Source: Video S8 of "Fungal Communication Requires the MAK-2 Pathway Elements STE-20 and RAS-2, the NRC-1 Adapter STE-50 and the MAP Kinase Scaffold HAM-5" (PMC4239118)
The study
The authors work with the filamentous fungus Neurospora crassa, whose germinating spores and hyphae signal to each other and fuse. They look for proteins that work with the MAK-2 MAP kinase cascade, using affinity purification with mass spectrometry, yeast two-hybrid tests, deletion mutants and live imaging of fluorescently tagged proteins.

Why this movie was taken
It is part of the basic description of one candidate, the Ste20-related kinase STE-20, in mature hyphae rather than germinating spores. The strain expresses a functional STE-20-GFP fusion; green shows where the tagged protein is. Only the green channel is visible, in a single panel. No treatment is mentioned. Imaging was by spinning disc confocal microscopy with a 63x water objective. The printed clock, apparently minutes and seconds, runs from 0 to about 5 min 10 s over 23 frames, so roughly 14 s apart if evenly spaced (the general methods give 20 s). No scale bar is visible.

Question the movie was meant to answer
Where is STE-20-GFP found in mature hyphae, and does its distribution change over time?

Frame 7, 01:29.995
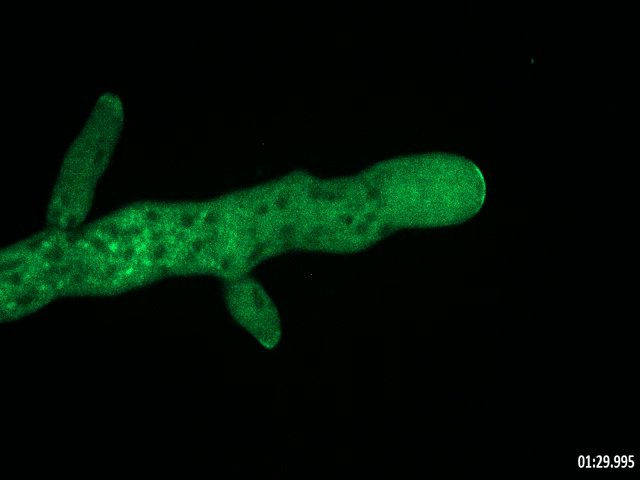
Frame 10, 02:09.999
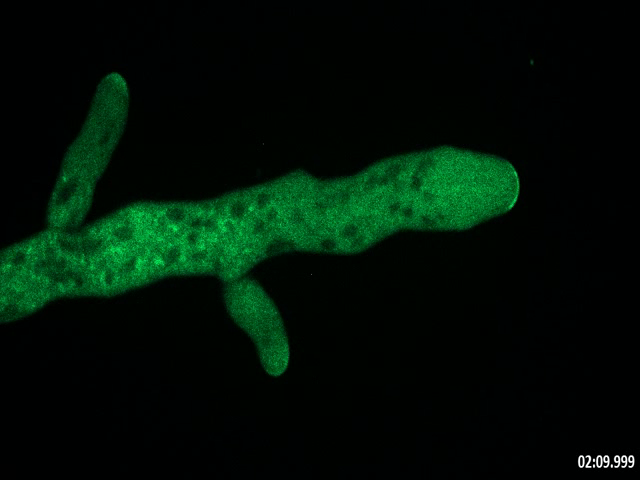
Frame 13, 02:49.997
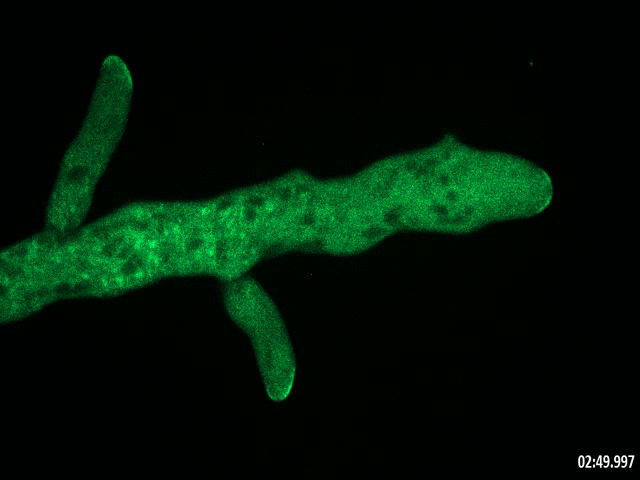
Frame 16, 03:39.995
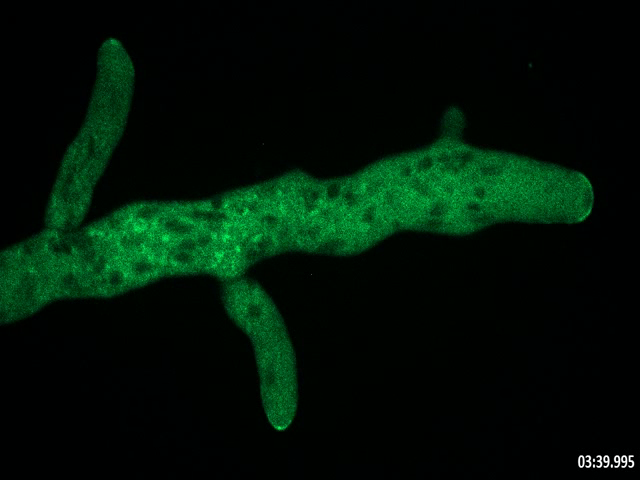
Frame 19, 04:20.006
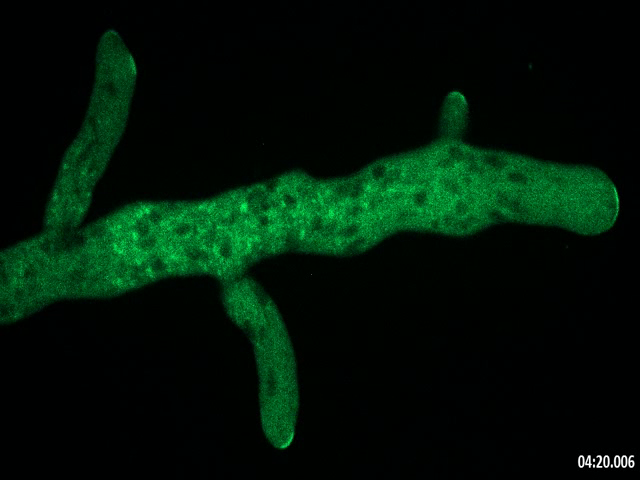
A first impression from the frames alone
STE-20 moves from paired flank patches to the centre of the front around each switch from swelling to tapering. Seen: the main apex passes twice through swelling then taper. In the first cycle two patches at 100 s become a small central spot at 120 s and a front-spanning layer at 130 s, as the dome narrows. In the second, flank label at 230-240 s becomes a central arc at 260 s, while the dome is still broad, and a narrower front grows out by 290 s. In the second cycle the arc covers less than the dome before the narrowing shows, so the label may predict tip shape. Established: Cdc42/Rac zone size is linked to tip width in polarised fungi. Inference: collapse of a wide, ring-like zone into a small one resets hyphal diameter. With only two cycles, the order is suggestive; in the first, recentring and narrowing appear in the same frame.

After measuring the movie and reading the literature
STE-20 tip ring briefly fills at its centre
In one growing mould filament, a tagged signalling kinase marked both sides of the tip in 13 of 20 measured frames and clearly filled the centre once, but whether such changes foretell narrowing of the tip cannot be decided from this movie.

What would decide this question (more apices, z-stacks, a RAC or CDC-42 marker) is not available. In one apex, a clear shift of STE-20-GFP from the flanks to the centre is seen at one of two switches from swelling to tapering.

I segmented the hypha and measured label along the apical membrane relative to the cytoplasm in 20 of 23 frames; the tip then meets the image edge. At 260 s the centre reaches 1.62 times the cytoplasm, against 0.82-0.97 in frames 11-18, and the arc spans less than the broad dome. GFP-RAS-2 in another hypha shows no strong flank pair or arc in 26 frames. At 120 s, the other switch, flank label disappears and the centre barely rises (0.88 to 1.07): mostly a loss of label, as a lateral branch first bulges.

Flanks with a dim centre are the usual state (13 of 20 frames). They persist through the narrow phase and are brightest at 190-200 s on the narrowest dome.

Does the label predict shape? Results conflict. Zone width is unrelated to tip curvature and to width laid down, itself a weak test. For the reader: the front also fills at 90 s, 30 s before the first narrowing; zone width correlates with later change of hyphal width (r 0.59-0.63) and with growth-zone width one frame later (rho about 0.67). The former lead is expected because width is read about 25 s of growth behind the tip. The latter is one of many tests, biased by interval length and absent at zero lag. Focus also remains open: total rim signal follows edge sharpness (rho 0.77), though zone width does not.

The paper reports a 'dynamic apical crescent and subapical collar', and Fig S5B shows the paired patches on a smooth hypha with the FM4-64 Spitzenkörper in the gap. Nearest earlier work has RAC as a ring and CDC-42 as a central crescent in this fungus, with RAC moving from crescent to ring as branches mature. BNI-1 flanks the Spitzenkörper, disappears before branching and returns displaced. That STE-20 follows GTPase zones is inference; cause was not tested.

Conclusion: fluctuating flank label with one clear central filling is seen and largely reported in the source. What is left as new, its timing near a diameter change, rests on one event, and a role in resetting diameter cannot be judged from it.

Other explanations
1. Reader's model, ring collapse leads and resets diameter (about 15%). For: frame 19 arc; frame 7; growth-zone rho about 0.67 one frame later; r 0.59-0.63 with later change of w20. Against: 1 of 2 switches shows a clear recentring; many lags and metrics were tried in one apex; growth-zone width is biased by displacement (rho -0.4 to -0.59); no relation to tip curvature; wide, bright ring on the narrowest dome. The lead over w20 is expected from geometry: at about 0.8 px/s the tip needs about 25 s to move the 20 px at which width is read.
2. Focus or section change of a constant ring or cap (about 13%). For: total rim signal tracks edge sharpness, rho 0.77; frames 2, 3 and 9 are dim and soft; single plane. Partly circular, since bright rim label sharpens the edge. Against: zone width does not track edge sharpness (rho -0.13). Not excluded.
3. Loss of tip label around lateral branch initiation, then return (about 10%, first event only). For: by eye the upper branch bump first shows at frame 9, where label is lowest; BNI-1 does this. Against: one event; does not explain frame 19.

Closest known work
Nearest: PMC3210136 (opened passages): N. crassa YFP-RAC forms a membrane ring excluding the extreme apex, YFP-CDC-42 an apical crescent; RAC goes from crescent in new branches to ring in mature hyphae, suggested to depend on growth rate. Same: ring and crescent states at the same sites. Left as new: a ring-to-arc change of STE-20 within about 20 s in one mature apex, seen once, near a diameter change.
PMC3265482 (opened passages): BNI-1 small crescents either side of the Spitzenkörper, lost shortly before branch initiation with a growth pause and rounded tip, then returning displaced. Differs: formin, minutes-long intervals, branching and turning.
PMC8148604 (opened passages): CRIB reporter in Trichoderma shifts before tip reorientation. Differs: direction, not width.
PMC3521734 (opened passages): MSS-4 subapical membrane ring in N. crassa. Different protein.
PMC9882835 (opened passages): Aspergillus vesicle domains and tip expansion; introduction says domain sizes have been correlated with diameter in several fungi.
PMC12704382 (opened passages): Botrytis Spitzenkörper versus crescent; width did not differ; no switch within a hypha captured.
PMC12387980 (abstract only): fimbrin cap-to-collar transition with faster elongation.

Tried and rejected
Correlations of centre index, zone width and flank strength with w20 and its change at seven lags, 42 tests: several high values, including centre index vs earlier widening (r 0.80 at -40 s), discounted for multiple testing and because width is read about 25 s of growth behind the tip. STE-20 centroid vs growth centre: rho 0.05-0.23, nothing. Tip curvature vs zone: nothing. Width laid down vs zone: nothing, but a weak null, since frame 21 is clipped at the edge, its last stretch is still forming and the branch base inflates some widths. Growth-zone lead: kept as a lead only; with under 20 circular shifts p cannot be resolved below about 0.05, and without dim frames at the 0.7 threshold it is 0.07. Four blur/depth settings: three keep narrow zones at frames 9 and 19; the coarsest leaves too little signal to judge. Side-branch profiles: large fluctuations, several frames with no value, not tested against width. Width of the S9 hypha was judged by eye, not measured. One script failed and was corrected.

